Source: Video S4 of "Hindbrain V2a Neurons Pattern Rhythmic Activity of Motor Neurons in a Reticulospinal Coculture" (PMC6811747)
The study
The authors use flow cytometry to purify two excitatory mouse neuron types, stem-cell-derived HB9+ spinal motor neurons and Chx10+ hindbrain V2a neurons. They grow them separately or together on cortical astrocytes and record their spontaneous activity.

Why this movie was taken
It shows Chx10+ neurons cultured without HB9+ neurons, at single-cell resolution. Cells were sorted from E12.5 hindbrains of Chx10:CFP mice and grown on an astrocyte layer for 10 days in culture. They were loaded with the calcium dye Rhod-3 (called Rhodamine3; grey, brighter when calcium rises) and imaged on a spinning disk confocal in HEPES-ACSF; no drug is mentioned. Single panel; the eight yellow boxes are regions used to measure calcium in Chx10+ neurons, identified by CFP (not shown here). Methods give one image per 150 ms for 2 min; the caption says 1–130 s of the recording. These do not fit 200 frames exactly, so the frame interval is unsure. No scale bar or clock.

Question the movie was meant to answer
Does calcium in these neurons change over time without stimulation, and how do the changes in different cells compare in timing?

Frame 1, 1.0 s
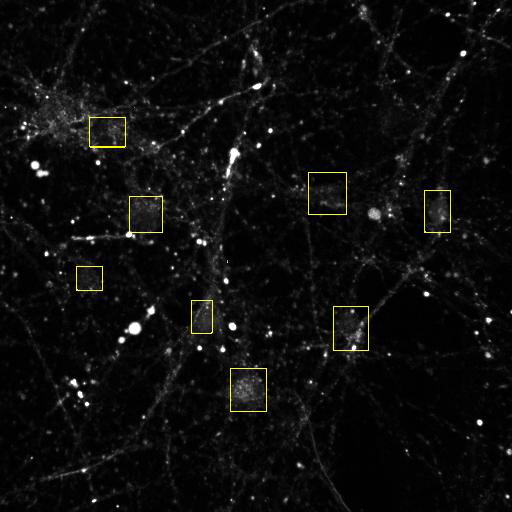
These hindbrain V2a neurons, sorted by Chx10 and grown for 10 days on cortical astrocytes, appear to be at or near resting calcium: the boxed somata are only faintly brighter than their surroundings, and none stands out as strongly loaded with calcium. One frame cannot exclude a small or decaying transient, and uneven dye loading could explain why the lowest boxed soma is brighter than the others.

V2a neurons are glutamatergic; in the animal, they help drive motor and breathing circuits. When such a neuron fires, depolarisation opens voltage-gated calcium channels, calcium enters within milliseconds, and pumps and exchangers clear it over the following seconds. Rhod-3 therefore reports spiking indirectly, with bursts blurring into one rise. Glutamate released onto neighbours can recruit them, so a connected excitatory population could fire together without any stimulus, whereas intrinsic excitability alone would make cells flicker independently. The recording tests which pattern appears when HB9+ motor neurons are absent.

Long, thin processes cross between the somata, so a substrate for connection exists, although the frame cannot show synapses, and some may belong to astrocytes. The intensely bright round spots and beads are probably dye trapped in organelles, debris or degenerating neurites rather than active cells.

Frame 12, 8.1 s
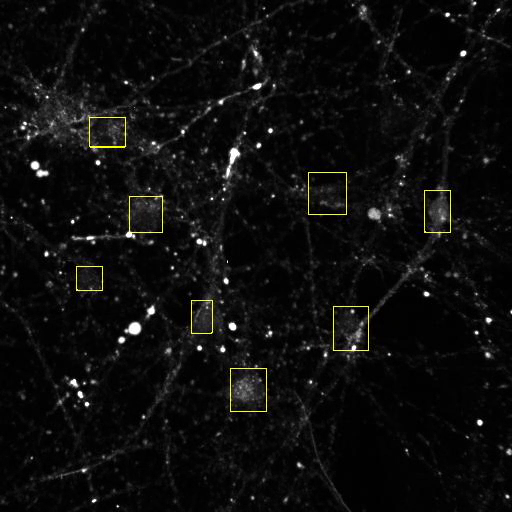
One V2a neuron, the boxed cell nearest the edge of the right-hand group, has probably just fired. After staying near rest for most of the interval, its soma is modestly brighter at 8.1 s, and both its processes now stand out: one running away from the group, the other running toward the lower boxed cell of that group. Because soma and neurites brighten together within about a second, the likeliest cause is a spike or short burst that spread through the cell and opened voltage-gated calcium channels along the membrane. A slow astrocyte calcium wave or a focus shift fits less well, since surrounding structures keep their brightness.

The other seven boxed neurons show no clear rise, including the one the bright process reaches. So this event, with no drug or stimulus mentioned, is confined to one cell so far. Whether intrinsic excitability or synaptic input triggered it cannot be told, and a contact that fails to recruit its neighbour, or is no synapse at all, would look the same.

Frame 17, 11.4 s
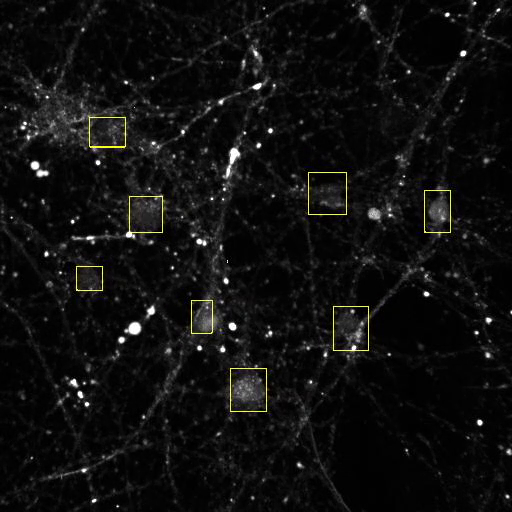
The V2a neurons have now fired together: between 8.1 and 8.8 s calcium rises in all eight boxed somata and in neurites across the field, including unboxed ones. Coincidence among independently firing cells is unlikely. The likelier cause is glutamate passing between connected neurons and recruiting them into a shared burst, without HB9+ cells, though no receptor blocker tests this. Such connections are plausible: in mouse brainstem slices, local Chx10 neurons excite one another (PMC8715053). The rise is too fast and widespread for a typical astrocyte calcium wave, and the steady dye-filled beads argue against a focus or illumination change.

Every boxed cell takes part, although the upper and lower somata of the right-hand group are dim and so look weaker; relative to their own resting signal they rise about as much as the upper left cell. The outer cell was already active at 8.1 s, so it may have led, but nothing shows it triggered the others.

Decay is slower than onset and differs between cells. By 11.4 s the left, upper left and lowest somata are down to about a quarter of their peak, while the middle soma is near half and the right-hand somata near 40%. Within the middle and outer cells the processes fade before the soma, probably because thin processes, with more membrane per volume, clear calcium faster.

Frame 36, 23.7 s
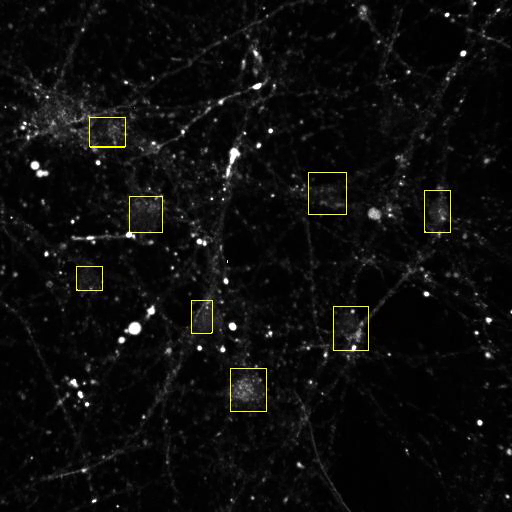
The V2a neurons have returned to near-resting calcium after their shared burst and have stayed quiet, with no second population-wide rise visible by 23.7 s. The middle soma and the outer cell of the right-hand group lose most of their remaining signal by about 13-15 s, so somatic recovery takes several seconds against an onset of under a second. Pumps and exchangers are probably clearing the calcium, slowed by buffering in the soma and by the dye itself.

The lowest soma stays grainy and brighter than the others throughout, which supports uneven loading or dye held in organelles more than continued firing.

Activity is therefore episodic so far. The pause could reflect depleted transmitter vesicles, a calcium-activated potassium current after the burst, or simply a wait for enough cells to fire by chance; the movie cannot separate these. Brief single-cell transients might also have been missed.

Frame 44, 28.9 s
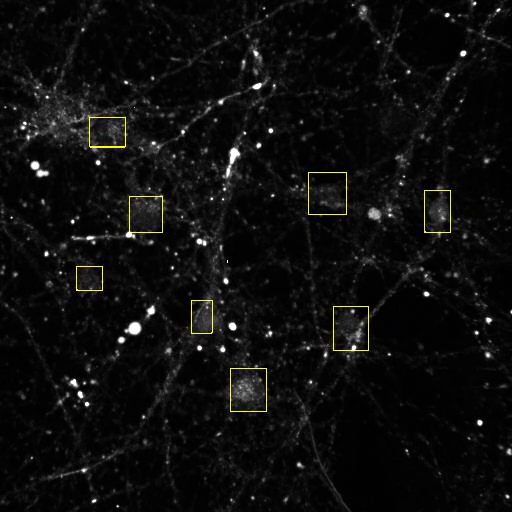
The V2a neurons have fired a second shared burst, nearly 16 s after the first. Between 23.7 and 24.3 s, calcium rises in all eight boxed somata and in neurites across the field, again without any mentioned stimulus. Repetition strengthens the case for a coupled excitatory network that periodically recruits itself, probably through glutamate, although two events do not establish a rhythm.

No cell clearly leads this time: the outer cell of the right-hand group is still near rest at 23.7 s and rises with the others, so its earlier head start does not mark it as a fixed pacemaker. A lead shorter than the frame spacing would be missed.

The outer cell is nearest its peak at 24.3 s, whereas the middle soma is at two-thirds and keeps brightening until 25.6 s, probably because calcium accumulates more slowly in its larger volume while firing continues. By 26.3 s the neurites and the left, upper left and lowest somata have lost about half their rise, while the middle and right-hand somata keep about three-quarters or more. At 28.9 s the same middle and right-hand somata are still slightly raised, so slow recovery is shared by four cells rather than special to the outer one.

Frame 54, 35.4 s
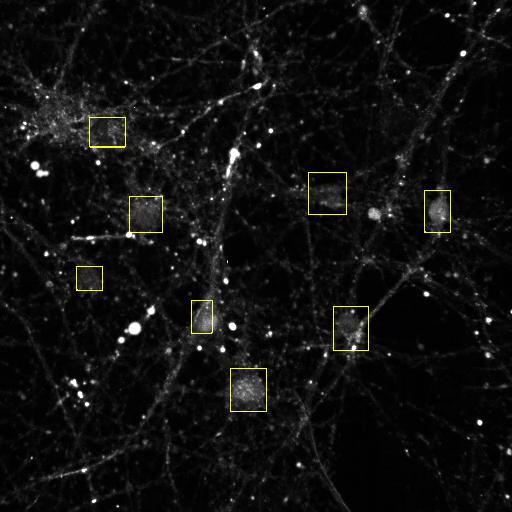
The V2a neurons have fired a third shared burst, only about 9 s after the second, and the outer cell of the right-hand group visibly leads it. All boxed cells are near rest at 32.1 s. At 32.8 s that cell's soma reaches about 40% of its coming peak and both its processes light up, while most other somata are still quiet; by 33.4 s calcium is up in all eight boxed somata and in neurites across the field. This repeats the order seen at 8.1-8.8 s, so the cell is probably more excitable or better driven than its neighbours, although it showed no lead in the second burst. An unseen neuron could drive it first.

The shorter gap (the first was nearly 16 s) argues against a fixed-period pacemaker. It fits an excitatory network that recovers from each burst and then re-ignites when enough cells happen to fire, though three bursts are too few to be sure.

All boxed somata take part, the upper soma of the right-hand group dimly, perhaps through poor dye loading. Recovery differs: by 35.4 s the left, upper left and lowest somata are at about a third of their peak, while the middle soma is near 70% and the three right-hand somata near 60%. Those four probably fired longer, took in more calcium or clear it more slowly.

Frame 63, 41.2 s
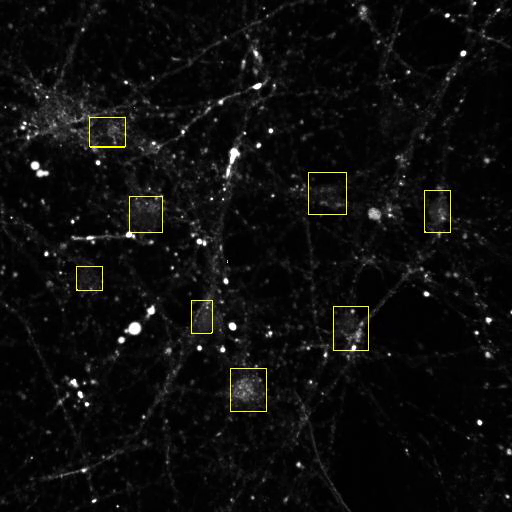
The V2a neurons have cleared the calcium from their third shared burst and are back near rest, with no fourth population-wide rise visible by 41.2 s. The middle soma and the outer right-hand cell, among the last to stay raised, fade through 36.0 and 37.3 s and are close to baseline by 38.6 s. That is about 5 s after onset and similar to the earlier recoveries, so pumps and exchangers probably remove each load at much the same pace, without calcium building up from burst to burst.

The network then stays quiet for a few seconds with calcium already low. Residual somatic calcium therefore does not by itself set when the next burst starts, although vesicle refilling or a lingering potassium current could still hold the cells back.

No boxed cell shows a separate transient during this pause, so firing outside the shared bursts is either absent here or too small for the dye to report.

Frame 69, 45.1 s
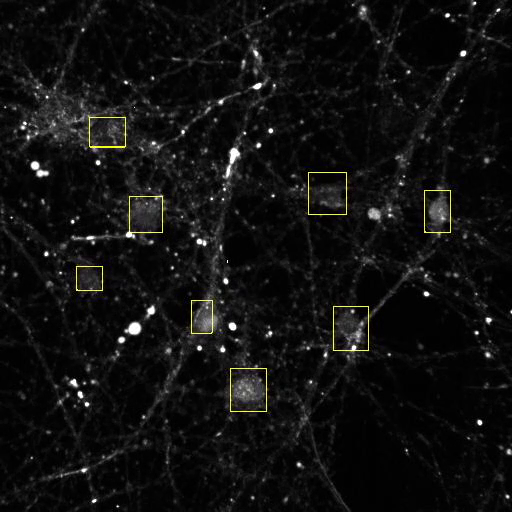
The V2a neurons have fired a fourth shared burst, about 10 s after the third, and the outer right-hand cell is again active first. At 42.5 s its soma is at nearly 40% of its coming peak and both its processes are bright, while the middle, lowest and left somata are still near rest; by 43.1 s calcium is up in all eight boxed cells and in neurites across the field. This cell has now led three of four bursts, so its lead is unlikely to be chance, though it could be a sensitive follower of a neuron outside the field. The last two gaps are similar, at 9-10 s, but the first was nearly 16 s, so the bursting recurs without being strictly periodic.

The middle neuron shows the time course within one cell. Its thick process, probably a dendrite, is already at its peak at 43.1 s, while its soma brightens further to 43.8 s. By 45.1 s the process has lost more than half its rise and the soma only a quarter. This supports slower filling and clearance in the larger somatic volume.

At 45.1 s the left, upper left and lowest somata are down to 35-40% of peak, while the middle and three right-hand somata are near 60-75%. The same split followed the third burst, so these differences are probably stable properties of each cell or its inputs.

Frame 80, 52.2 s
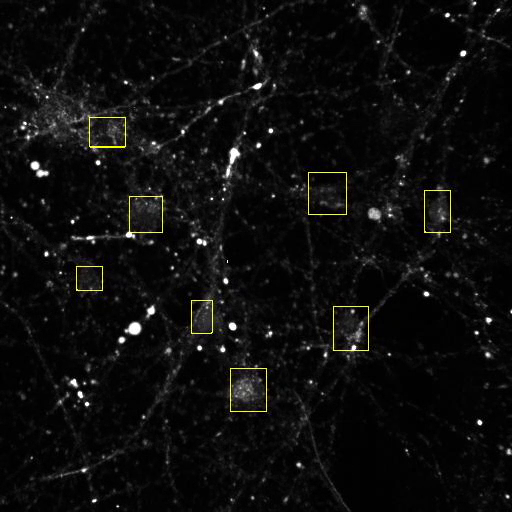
The V2a neurons have cleared the calcium from their fourth shared burst and are near rest again, with no fifth population-wide rise visible by 52.2 s. The middle soma loses most of its remaining signal by 46.4-47.7 s, and the outer right-hand cell fades alongside it. Both are close to baseline by about 49 s, some 6 s after onset. This resembles the earlier recoveries, so pumps and exchangers appear to be keeping up with repeated bursts. The lowest soma keeps its grainy brightness, again pointing to dye loading rather than firing.

The outer cell, which led three of the four bursts, also stays quiet after its recovery. Nine seconds after the burst began the network has reached the shortest gap it has shown so far, and neither this cell nor any other boxed neuron clearly shows a new transient.

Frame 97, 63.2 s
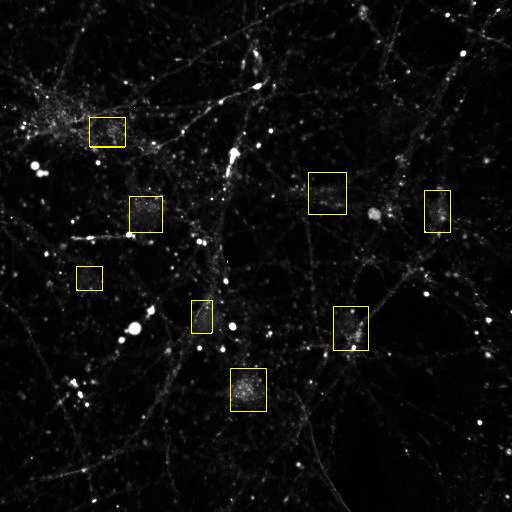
The V2a neurons stay near resting calcium through most of this interval, with no fifth shared burst by 63.2 s. Earlier bursts left the middle and outer right-hand somata raised for about 5 s, so a burst of that size should not have slipped between the frames, although brief single-cell transients could have. At 60.6 s the middle soma and its thick processes brighten faintly while the other boxed cells stay quiet; this is probably a few spikes in that one neuron, and no shared burst follows within the next 2 s.

About 20 s have now passed since the fourth burst began, the longest gap so far after roughly 16, 9 and 10 s. The network has re-ignited after only 9-10 s before, so recovery of vesicles or decay of a potassium current probably does not explain the whole pause. More likely, the recovered cells are waiting for enough chance firing to recruit one another, although slower recovery after the last two closely spaced bursts remains possible. In rat cortical cultures with inhibition blocked, a refractory period followed by chance triggering describes the timing of burst groups reasonably well (PMC3795681).

The outer right-hand cell, which led three earlier bursts, also stays silent through this pause.

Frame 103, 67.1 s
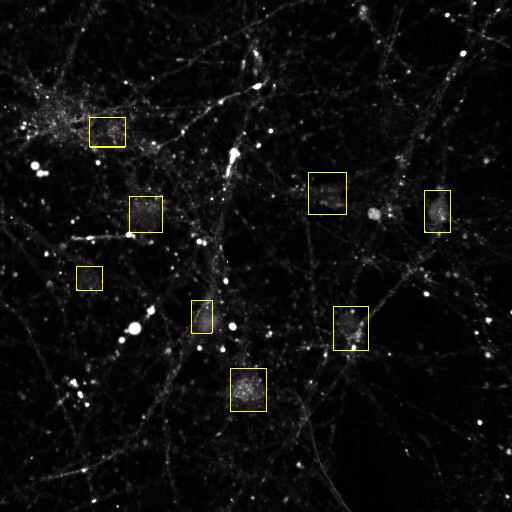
The V2a neurons have fired a fifth shared burst, ending the longest pause so far, about 21 s after the fourth. Calcium is low in all boxed cells at 63.2 s, including the outer right-hand cell, so as in the second burst no leader is visible. By 63.9 s calcium is rising in all the boxed somata and in neurites across the field. The network therefore still ignites as a whole after a long silence, and gaps of roughly 16, 9, 10 and 21 s favour irregular, probably chance-triggered recruitment over a clock.

The frame at 63.9 s catches the rise part-way. The outer right-hand soma is already at about 70% of its peak and the neurites and middle soma at about 55%, whereas the left and lowest somata are at about 40% and the upper left one at 30%; all are near peak at 64.5 s. The left cells may have joined slightly later, but slower somatic filling or weaker early firing is as likely.

Recovery follows the familiar order: at 65.8 s the left somata and neurites are down to about half, while the middle and right-hand somata are near 80%. At 67.1 s the latter are still near 30% and the left somata near 13%. This strengthens the idea that decay differences are stable properties of each cell or its inputs.

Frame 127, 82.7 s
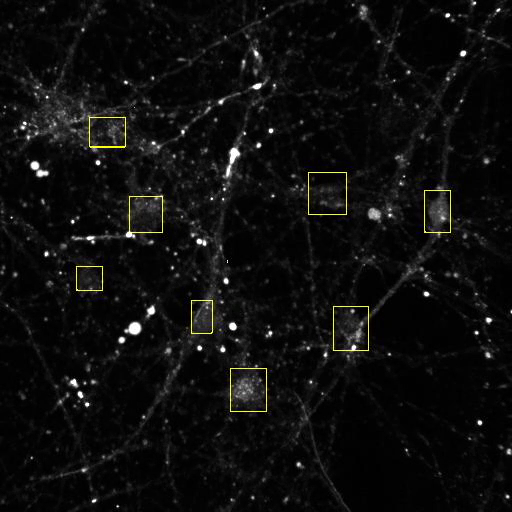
The outer right-hand V2a neuron fires twice in this interval, and only the second time is there wider activity. After the fifth shared burst all boxed cells fall close to baseline by about 70-72 s. At 73.0 s the outer soma rises to roughly a quarter of its burst size and both its processes light up, then it fades within about 2 s; no shared burst follows. Its firing is therefore not sufficient to ignite the network, perhaps because too few other cells were ready or the volley was too small.

From 78.8 to 80.1 s the middle soma and its thick processes brighten weakly while the other somata stay quiet, again without a shared burst. These events show that single neurons fire between bursts.

By 82.7 s, about 19 s after the fifth burst began, the outer soma is at about 44% of a full burst rise and both its processes are bright. This time others have begun to join: the lower and upper somata of its group are at 20-30%, and the middle, left and lowest somata and neurites across the field are up slightly. This is the leading edge of recruitment rather than one cell acting alone. The outer cell also led three earlier bursts, which suggests it is more excitable or better driven than the others, although two bursts showed no such lead.

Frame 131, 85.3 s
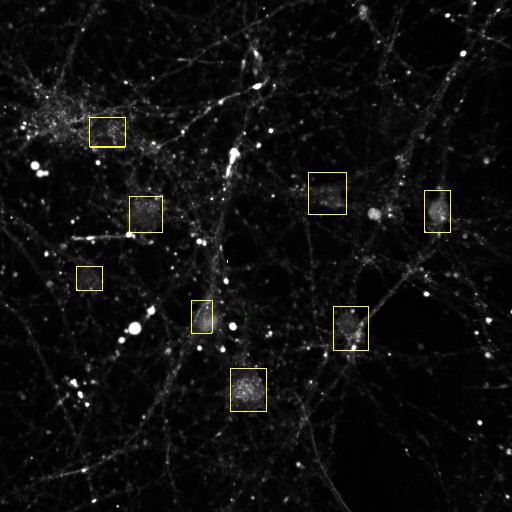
The V2a neurons have fired a sixth shared burst, within about 0.7 s of the outer right-hand cell's activity at 82.7 s. By 83.3 s calcium is at or near its peak in all eight boxed somata and in neurites across the field. The outer cell has thus been visibly active just before four of six bursts, but it also fired once without a burst. It may help ignite the network when other cells are ready, or it may simply be an early, sensitive follower of a cell outside the field; order alone cannot decide.

This burst comes about 19 s after the fifth, so long pauses recur alongside the 9-10 s gaps.

Within the outer cell, the process running away from the group has lost about three-quarters of its rise by 85.3 s while the soma keeps about half, consistent with faster clearance in thin neurites. The left and upper left somata are down to about a quarter by then, and the middle and right-hand somata are near half, repeating the earlier differences between cells.

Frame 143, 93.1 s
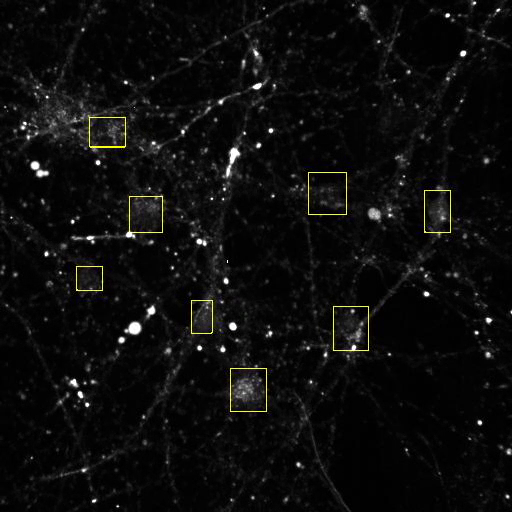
The V2a neurons have cleared the calcium from their sixth shared burst and are near rest again, with no seventh population-wide rise visible by 93.1 s. The middle soma loses most of its remaining signal by 86.6 s and is close to baseline by about 88-89 s, while the outer right-hand cell dims over the same period. That is again some 5-6 s after onset, so after six bursts pumps and exchangers show no obvious sign of falling behind.

About 10 s have passed since the burst began, so the network has already reached the shortest gaps it has shown without re-igniting. Calcium has been low for several seconds, which again suggests that clearance alone does not set the next burst.

At 93.1 s the outer right-hand soma and both its processes are faintly brighter than a frame earlier, while the other boxed somata stay quiet. This resembles the start of its activity before four earlier bursts, but it is much weaker, and the same cell has fired once without a burst following.

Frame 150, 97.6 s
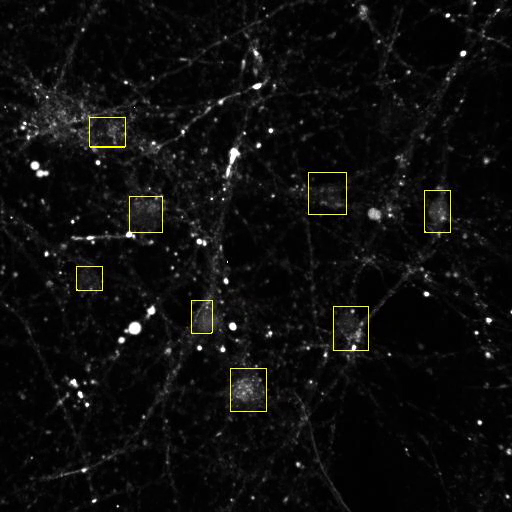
The V2a neurons have fired a seventh shared burst, only about 10 s after the sixth began. A short gap following two pauses of 19-21 s shows that the network has not simply been slowing down, and 9-10 s remains the shortest recovery it seems to need before chance firing can recruit it again.

The rise is spread over two frames. At 93.7 s the outer right-hand soma, faintly active a frame earlier, is at about 65% of its peak, the lower soma of its group and the neurites are near half, and the middle, lowest and left somata are at about 30%. All are near peak at 94.3 s. The fifth burst showed much the same order, which fits slower somatic filling while firing continues, though later recruitment of the left cells is still possible.

By 95.6 s neurites and the left, upper left and lowest somata have lost about half their rise, while the middle and right-hand somata keep 70-80%. At 97.6 s, about 4 s after onset, the middle and right-hand somata are still at 16-20% and the others below 10%. That matches earlier bursts at the same delay, so recovery is neither speeding up nor slowing.

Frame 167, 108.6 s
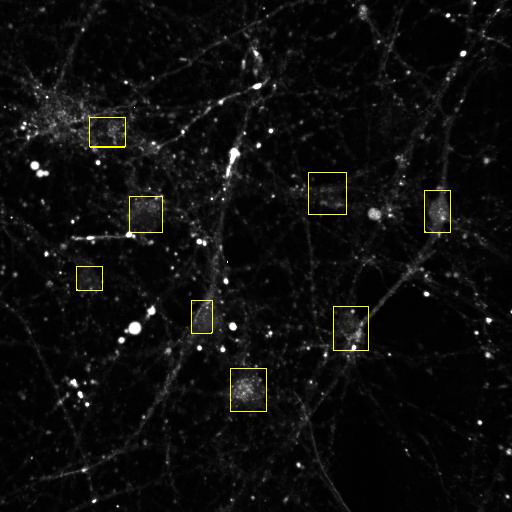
The outer right-hand V2a neuron is firing again, and this time others are already joining it. The culture returns to resting calcium after the seventh burst. At 106.7 s the middle soma and both its thick processes brighten on their own, most strongly in that frame, while the outer cell and the left somata stay at rest. As at about 79 s, one neuron fires and no shared burst follows within a second.

By 108.6 s, about 15 s after the seventh burst began, the outer cell's soma is at more than 40% of a full burst rise and both its processes are bright, which fits spikes opening calcium channels throughout one neuron. The lower cell of its group, reached by one process, is at about 30%, although part of that comes from the process ending there. The upper cell of the group, the middle soma and neurites across the field are near 20%, and the left somata are up by 10-15%.

The pattern is graded, with the outer cell ahead of a population that is already being recruited. Repeated early activity makes it less likely that this cell's lead is chance, and probably marks it as more excitable or strongly driven. It does not show that this cell ignites the network: an unseen neuron could drive it first, and at 73.0 s it fired without a shared burst.

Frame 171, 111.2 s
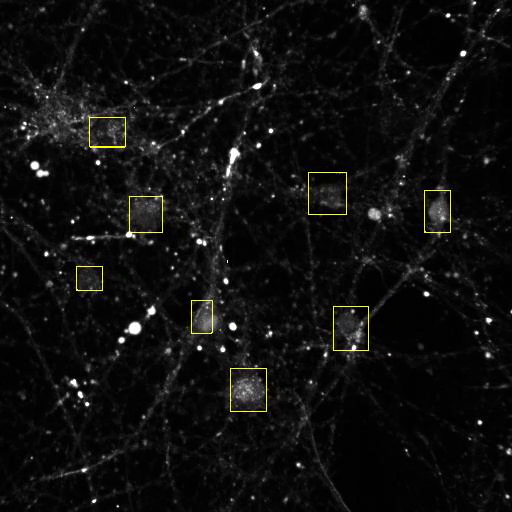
The V2a neurons have fired an eighth shared burst, within about 0.7 s of the outer right-hand cell's activity at 108.6 s. By 109.3 s calcium is up in all eight boxed somata and in neurites across the field, some 15-16 s after the seventh burst, another irregular gap.

The outer cell has now been visibly early in six of eight bursts, once only faintly, and has fired once with no burst following. Its early rises are therefore usually the leading edge of recruitment, yet its firing does not always spread. The cell may help ignite the network or be a sensitive early follower; only silencing or stimulating it would tell.

The left somata are already at their peak together with the neurites this time, unlike in the fifth and seventh bursts, so their apparent lag probably depends mainly on when a frame catches the rise. Recovery again differs: by 111.2 s neurites and the left, upper left and lowest somata are down to 25-35%, while the middle and right-hand somata are still near 50-60%.

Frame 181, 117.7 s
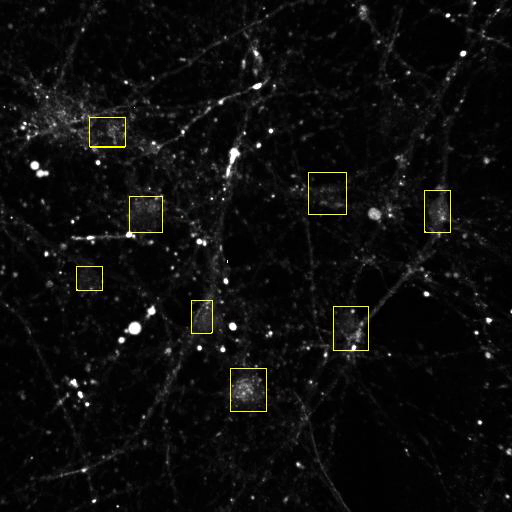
The V2a neurons have cleared the calcium from their eighth shared burst, and no ninth population-wide rise is visible by 117.7 s. The middle soma loses most of its remaining signal by 112.5-113.1 s and is close to baseline by 114.4 s, about 5 s after onset. The outer right-hand soma dims over the same period, so after eight bursts pumps and exchangers still remove each load at much the same pace.

By 117.7 s, some 8-9 s after the burst began, the outer cell is starting to fire again. Its soma is at about 16% of a burst-sized rise and both its processes are brighter than in the preceding frames, while the lowest and left somata stay quiet and the middle one hardly changes. This resembles its early activity before six previous bursts, though it is weaker than in most of them. If a shared burst follows, that would strengthen the case that this cell is recruited early; if none does, it would match the event at 73.0 s, when the cell fired alone.

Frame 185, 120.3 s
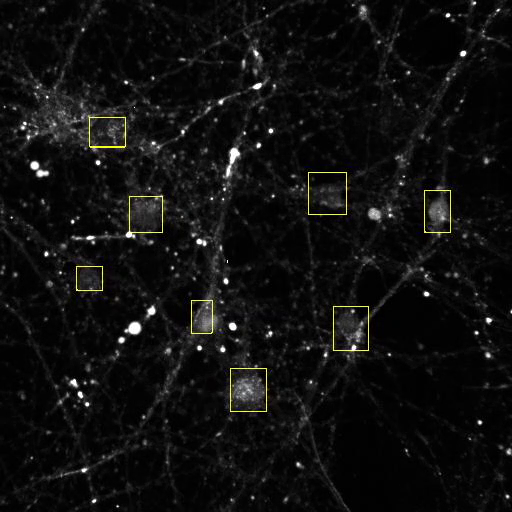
The V2a neurons have fired a ninth shared burst, within about 0.7 s of the outer right-hand cell's weak activity at 117.7 s. By 118.3 s calcium is up in all eight boxed somata and in neurites across the field. That cell has now been visibly early in seven of nine bursts, and fired alone once. This strengthens the view that it is recruited early, but still does not show that it ignites the network.

The gap since the eighth burst is only about 9 s. Gaps have thus ranged from about 9 to 21 s and none has been clearly shorter, which fits a recovery period of several seconds followed by a variable wait for recruitment, though nine bursts cannot prove a minimum.

The middle soma brightens further by 119.0 s while its thick process has already reached its peak, again consistent with slower somatic filling. By 120.3 s the left, upper left and lowest somata are down to 30-40%, whereas the middle soma is near 70% and the right-hand somata near 60%, so the cell-specific recovery order holds.

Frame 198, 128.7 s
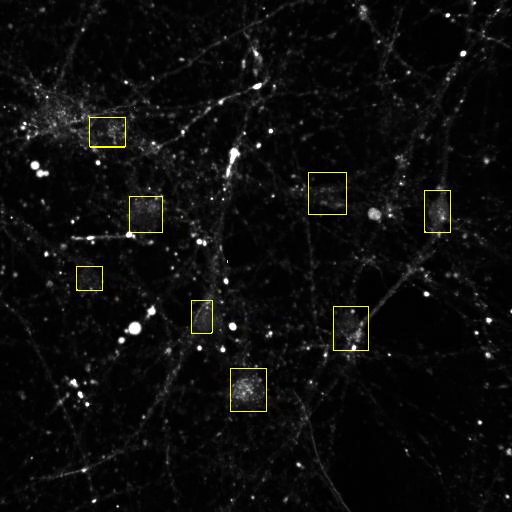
The V2a neurons have cleared the calcium from their ninth shared burst, and no tenth population-wide rise is visible by 128.7 s. The middle soma loses most of its remaining signal by 121.6-122.9 s and is near baseline by about 124 s, while the outer right-hand cell dims alongside it. Recovery again takes about 5-6 s, so nine bursts have not visibly slowed the pumps and exchangers.

By 128.7 s, about 10 s after that burst began, the outer cell is firing again. Its soma is at about 20% of a burst-sized rise and both its processes are more distinct than in the preceding frames, while the middle, lowest and left somata stay quiet. Similar activity preceded seven earlier bursts, and the timing falls within the range of gaps seen. A burst may therefore be starting, but this cell has also fired without one, and wider recruitment is not yet visible.

